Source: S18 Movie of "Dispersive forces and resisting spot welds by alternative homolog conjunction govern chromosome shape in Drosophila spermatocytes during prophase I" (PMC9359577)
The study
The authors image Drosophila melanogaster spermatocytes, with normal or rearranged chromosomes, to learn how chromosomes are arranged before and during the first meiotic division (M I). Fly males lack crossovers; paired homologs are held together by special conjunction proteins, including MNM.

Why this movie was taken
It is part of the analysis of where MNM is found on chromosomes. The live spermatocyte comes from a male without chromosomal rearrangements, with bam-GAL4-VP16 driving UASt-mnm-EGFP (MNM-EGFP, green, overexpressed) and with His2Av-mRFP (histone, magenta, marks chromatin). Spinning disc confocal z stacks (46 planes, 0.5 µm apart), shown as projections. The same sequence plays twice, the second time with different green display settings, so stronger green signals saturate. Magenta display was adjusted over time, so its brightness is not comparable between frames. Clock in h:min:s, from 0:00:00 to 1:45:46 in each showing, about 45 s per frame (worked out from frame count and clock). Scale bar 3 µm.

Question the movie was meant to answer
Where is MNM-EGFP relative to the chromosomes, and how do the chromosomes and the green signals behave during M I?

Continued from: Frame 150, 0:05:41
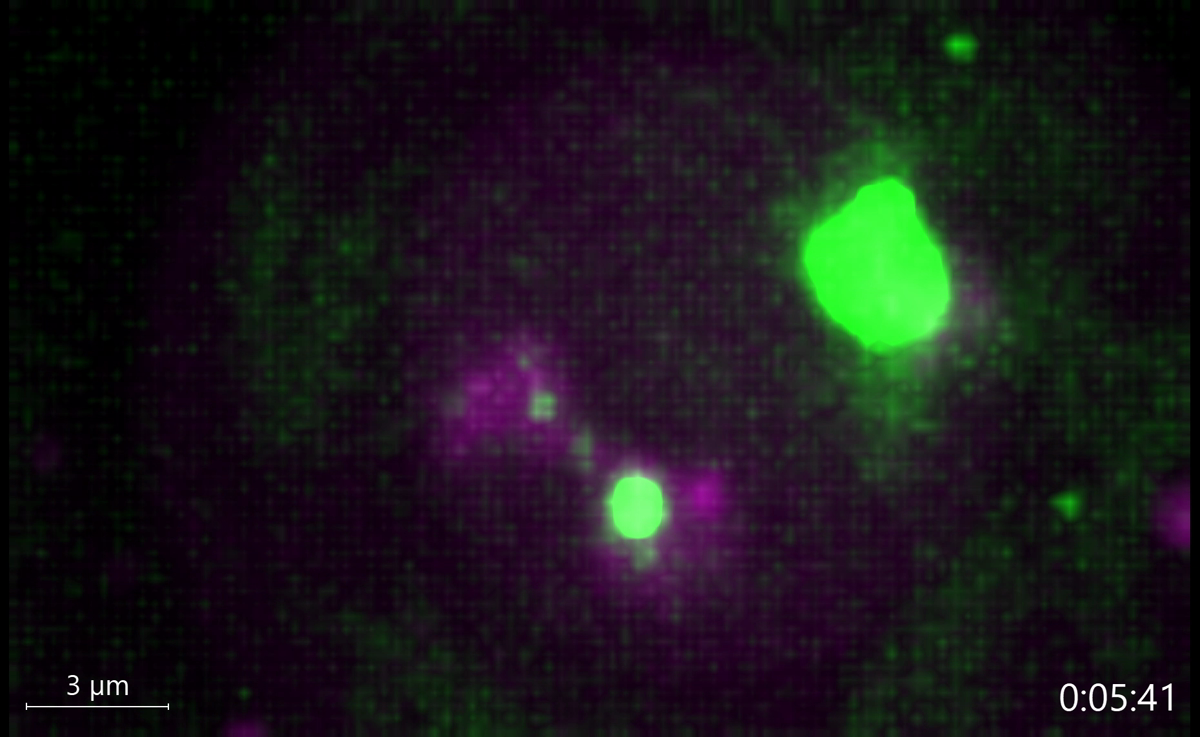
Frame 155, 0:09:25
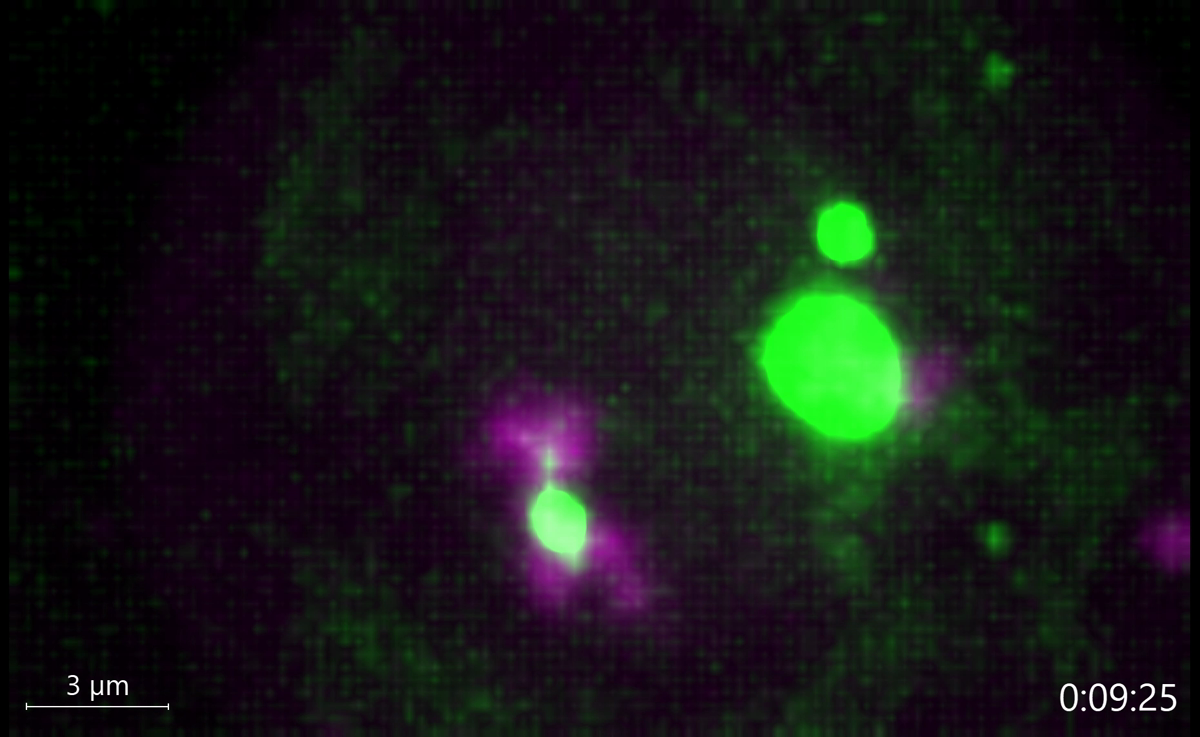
The two autosomal masses keep compacting in early prometaphase I and stay tied together through MNM-EGFP. The small focus on one mass closes from about 2.9 to 1.5 µm from the compact dot by 0:07:11, then only to 1.3 µm, with a thin MNM-positive bridge between them. By 0:08:40 the other mass forms two lobes splaying from the dot, and satellite foci seen there at 0:06:26 have drawn in. The study's S17 movie shows this same arrangement and labels it conjoined chr2 and chr3 bivalents, so the dot and bridge probably link two different bivalents rather than only homologs. Excess MNM may have created that link.

The large body moves about 2 µm with probable X-Y chromatin still on its peripheral side, but stays some 7 µm from the dot. Its rounded piece seems to overlap it until 0:07:55 only because both saturate here; the weaker display already shows a gap at 0:07:11, widening to over 1 µm by 0:09:25. No chromatin is obvious on the piece, so shedding of excess MNM and MNM on the weakly marked fourth bivalent both remain possible.

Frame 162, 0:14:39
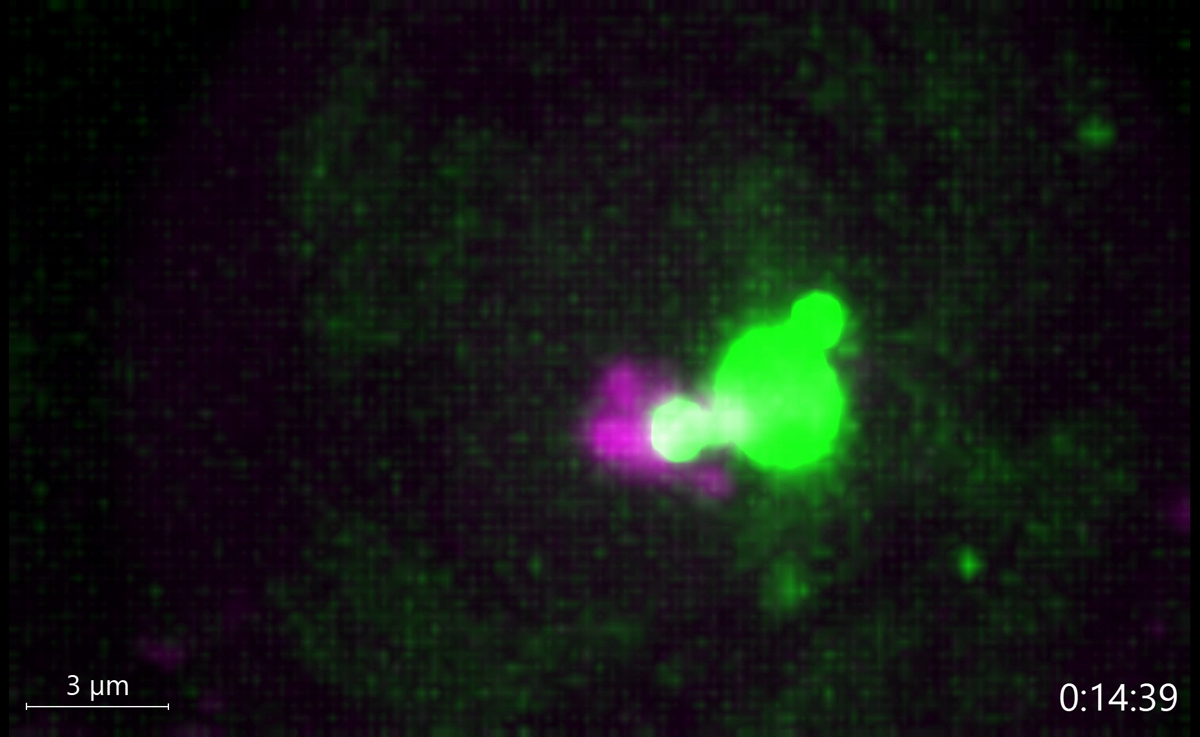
The prometaphase bivalents turn as they gather, as expected if microtubules are capturing and pulling kinetochores, though the spindle is unlabelled. The compact MNM-EGFP dot stays almost 7 µm from the large body through 0:10:55, closes to about 4 µm by 0:13:09 and to 2.2 µm now. The autosomes cover most of that distance; the body mainly rotates and shifts back and forth.

Probable X-Y chromatin swings around the body from its peripheral side to face the autosomes, keeping contact throughout. Meanwhile the axis between the autosomal dot and its minor focus turns about 90° by 0:13:09, yet they remain some 1.2 µm apart, favouring a physical link. The strip now joining dot and body holds both histone and MNM, but projection cannot tell X-Y from autosomal chromatin.

The rounded piece appears to touch the body again, but this is saturation: in the weaker display a gap of roughly 0.4 to 1.2 µm separates them throughout. The piece still follows the body at about 2 to 2.5 µm between centres, so a thin, unseen connection is possible, but merging is not supported.

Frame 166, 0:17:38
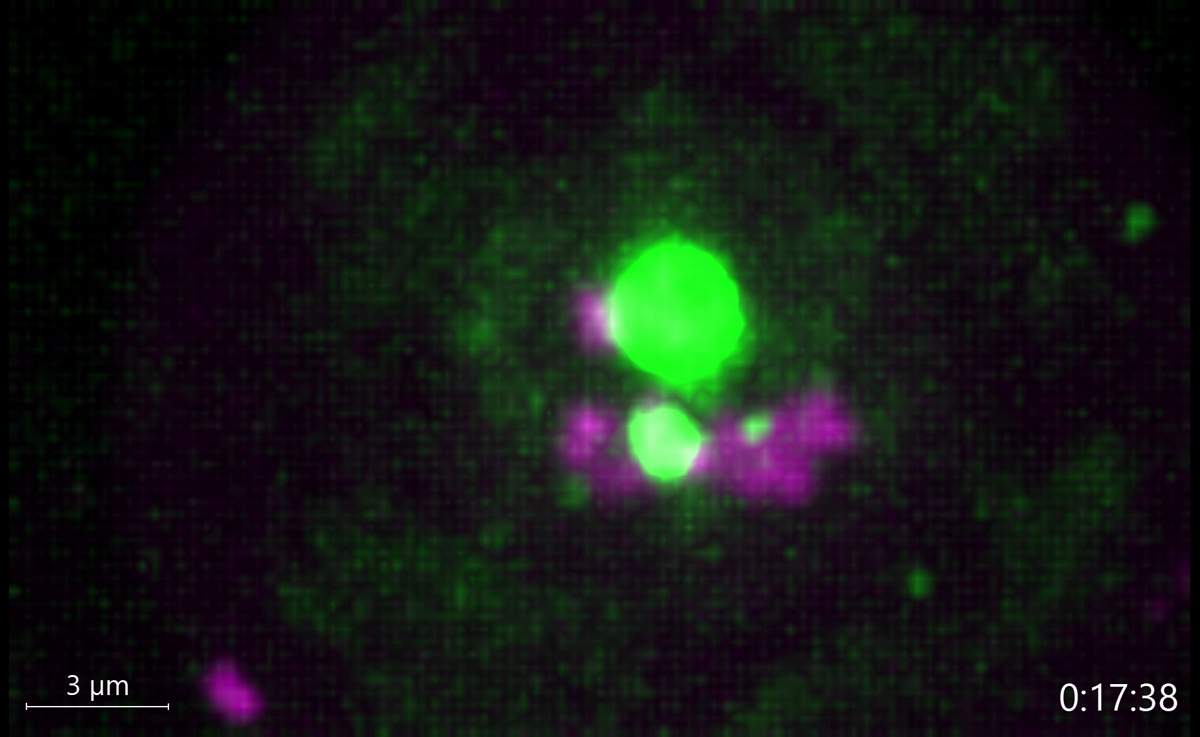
The bivalents keep reorienting in prometaphase I, making rapid back-and-forth movements that fit kinetochores gaining and correcting attachments on the unlabelled spindle. The autosomal MNM-EGFP dot jumps about 2 µm outward by 0:15:24, opening its gap to the large body to 3.2 µm. The body then follows, closing it to about 1.4 µm, before moving aside to end 2.7 µm away. The earlier strip joining dot and body is therefore probably overlap rather than a lasting link.

Chromatin hidden over the body emerges as a second autosomal mass, and by 0:17:38 lobes flank the dot in a row about 6 µm long. Probable X-Y chromatin still hugs the body. The minor focus sits on one mass, now almost 2 µm from the dot, so the constant spacing I cited as evidence of a link has not held, although stretching is possible.

The rounded piece leaves the body and reaches that second mass at 0:16:08, which weakens tethering. It is then lost as a free piece, and the dot enlarges and elongates. The weaker display resolves two small foci there at the same moment, only about half a micrometre apart, so the piece has probably come to lie on or beside the dot.

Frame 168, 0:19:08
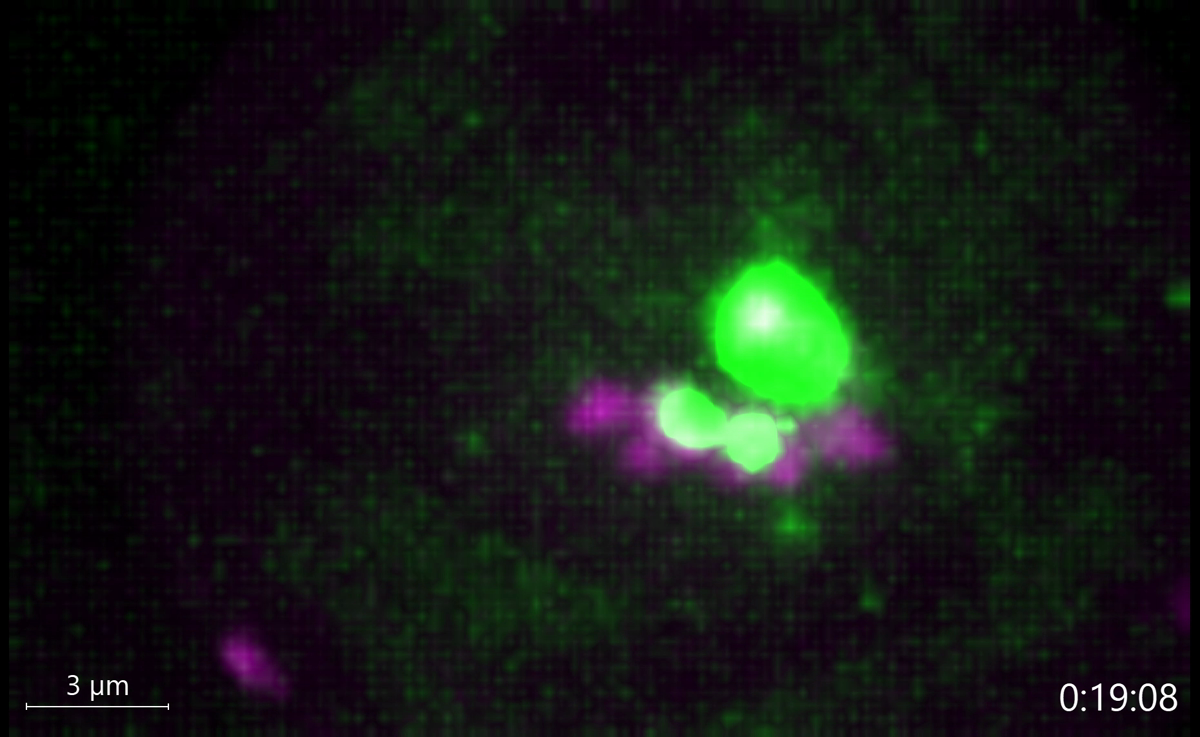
The bivalents keep shuffling in prometaphase I, and the enlarged autosomal MNM-EGFP dot resolves into two foci. The dot looks single and about 1.6 µm across at 0:18:23, although the weaker display already separates two touching foci. By 0:19:08 two foci of some 1.3 µm sit 1.4 µm apart, both overlapping chromatin in the autosomal row. Each is smaller than the earlier dot. The rounded piece therefore probably lay against the dot and has now moved off it; one merged deposit pulled apart by spindle forces is less likely.

The tiny minor focus persists just beside the second focus, so the two are different deposits, and the piece lying on or joining chromatin fits best.

The large body shifts about 2 µm along the row and elongates slightly, further than the autosomes move. Probable X-Y chromatin goes from its side to overlap it in projection, consistent with rotation while attached. The homologs show no sign of separating.

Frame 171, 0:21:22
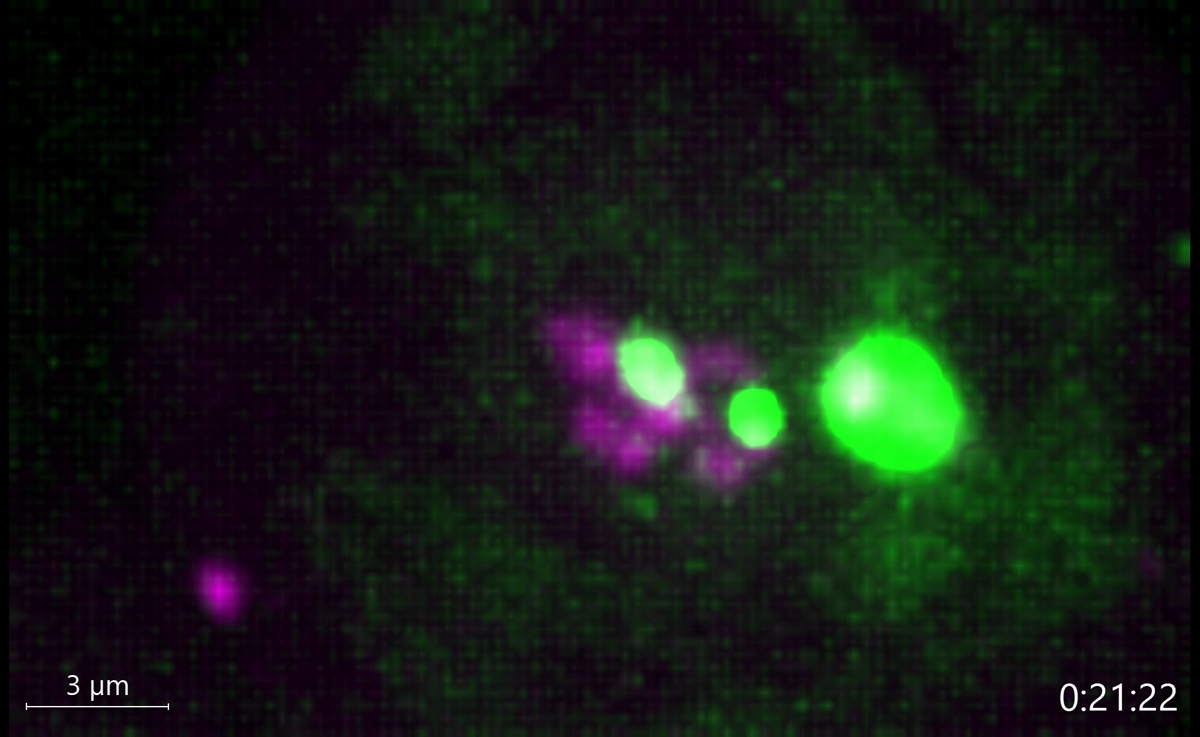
The prometaphase bivalents are still being pulled about, and the two MNM-EGFP foci that resolved earlier now move steadily apart, from 1.4 to 2.4 µm. Each keeps its size, and by 0:21:22 the second lies between two small chromatin lobes. Separate motion with different chromatin favours the rounded piece having joined, or come to overlie, another bivalent over one deposit being stretched, and may mark a linkage between its homologs.

The tiny minor focus does not follow the second focus. It lies between the two by 0:20:37, then about 1.1 µm from the first, close to its earlier spacing, so their link regains some support.

The large body moves nearly 2 µm by 0:19:52, then shifts little until the last step carries it clear of the row. No chromatin now protrudes from it, though a histone overlap persists on the side facing the autosomes. X-Y is probably still hidden against it, but the small lobes could be X-Y chromatin that has left it. Homologs have not visibly separated.

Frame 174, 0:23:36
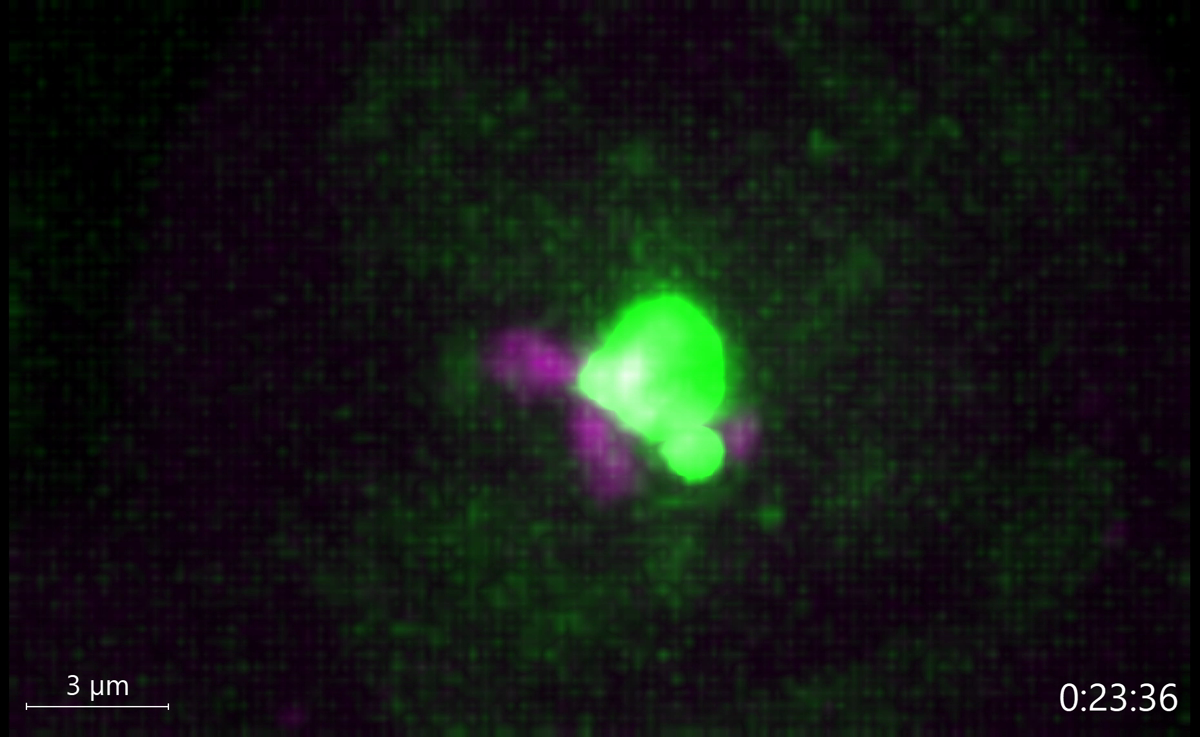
The prometaphase bivalents are still being pulled to and fro. The large MNM-EGFP body barely shifts by 0:22:07, moves nearly 2 µm toward the autosomes by 0:22:52, then about 3 µm more by 0:23:36, ending over them in projection. This late acceleration, to roughly 4 µm/min, fits a sudden kinetochore-driven pull on X-Y dragging the body along, rather than diffusion of so large a deposit. The pointed side of the body is probably one smaller focus overlapped by it, with the other at its edge; neither fusion nor lasting contact can be concluded.

Chromatin reappears on the body's leading side at 0:22:52, while separate lobes still flank the second focus. X-Y therefore probably never left the body, and those lobes more likely belong to another bivalent.

The two foci first close from 2.4 to about 1 µm, then reopen to 1.9 µm, so their earlier steady separation was part of an oscillation, not the start of homolog separation.

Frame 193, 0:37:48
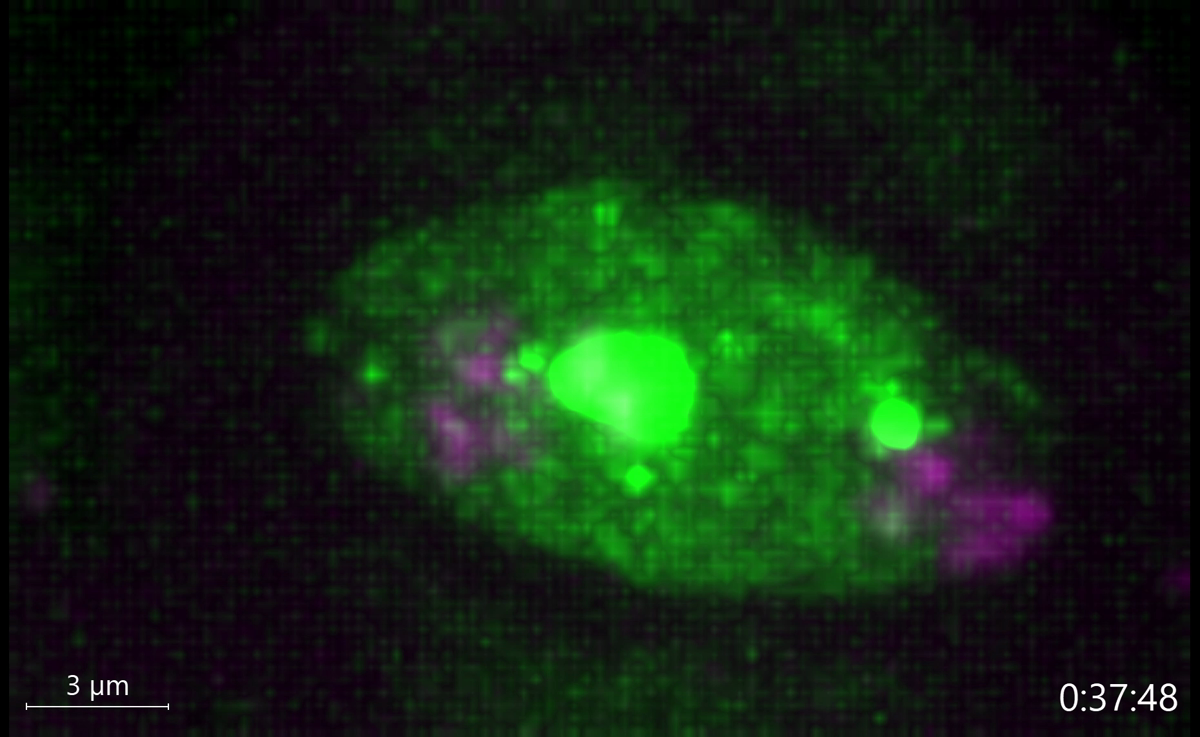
The bivalents settle near the middle of the cell, then anaphase I starts abruptly after 0:35:33. From 0:25:51 the large MNM-EGFP body drifts only about 1 µm while chromatin clusters along one side, fitting balanced pulling on bi-oriented homologs, although lobes still shift. By 0:36:18 one chromatin mass stands almost 5 µm from the rest, and by 0:37:03 a second follows with an MNM focus at its trailing end, so the bivalents part in steps.

MNM-EGFP haze around the body is steady from 0:25 to 0:35:33, hardly higher at 0:36:18, then rises by half within 45 s. Visible release therefore comes just after the first chromatin moves, within the limits of frame spacing. So much MNM probably switches from bound to mobile, as expected if separase cleaves UNO. By 0:37:48 the haze fills an ellipse about 16 by 9 µm, fitting retention by spindle membranes. Small MNM fragments scatter inside it. Saturation hides losses from the deposits.

Release is incomplete: a 1.1 µm focus sits at the inner edge of one group, and the body lags between the groups, now about 10 µm apart. Histone overlaps it, so the trailing chromatin may be X-Y held or burdened by excess MNM.

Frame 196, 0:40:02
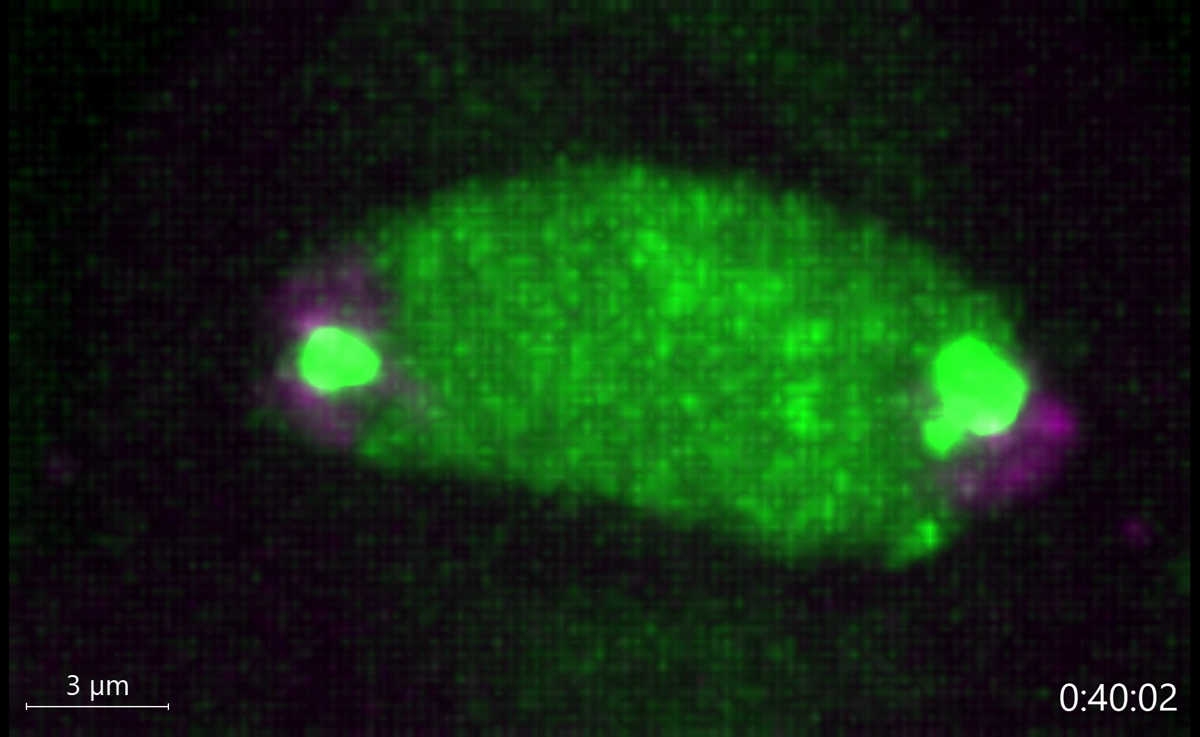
X and Y probably separate now, last of the bivalents, and the large MNM-EGFP body divides between them. The body is stretched into two lobes joined by a neck at 0:38:33, about 5 µm end to end, as expected if opposing kinetochores pull on X and Y still stuck together by residual MNM. The weaker display shows the neck already nearly empty of MNM, so the join is close to failing. By 0:39:17 the neck has broken. One portion moves only 2 µm to its nearby chromatin group, but the other crosses about 7 µm, roughly 9 µm/min, and tapers toward its pole. Stored tension released at rupture could explain that speed. In other work too, overexpressed MNM-EGFP on X-Y stretched and the sex chromosomes lagged slightly (PMC6538143), so excess MNM probably delayed the parting, though the sex chromosomes are unlabelled here.

Release continues: the focus at the far group shrinks from 1.1 to about 0.7 µm by 0:38:33 before the arriving portion obscures it, both portions shrink by 0:40:02, and the membrane-bounded haze brightens. The main chromatin groups separate from about 10 to 14 µm.

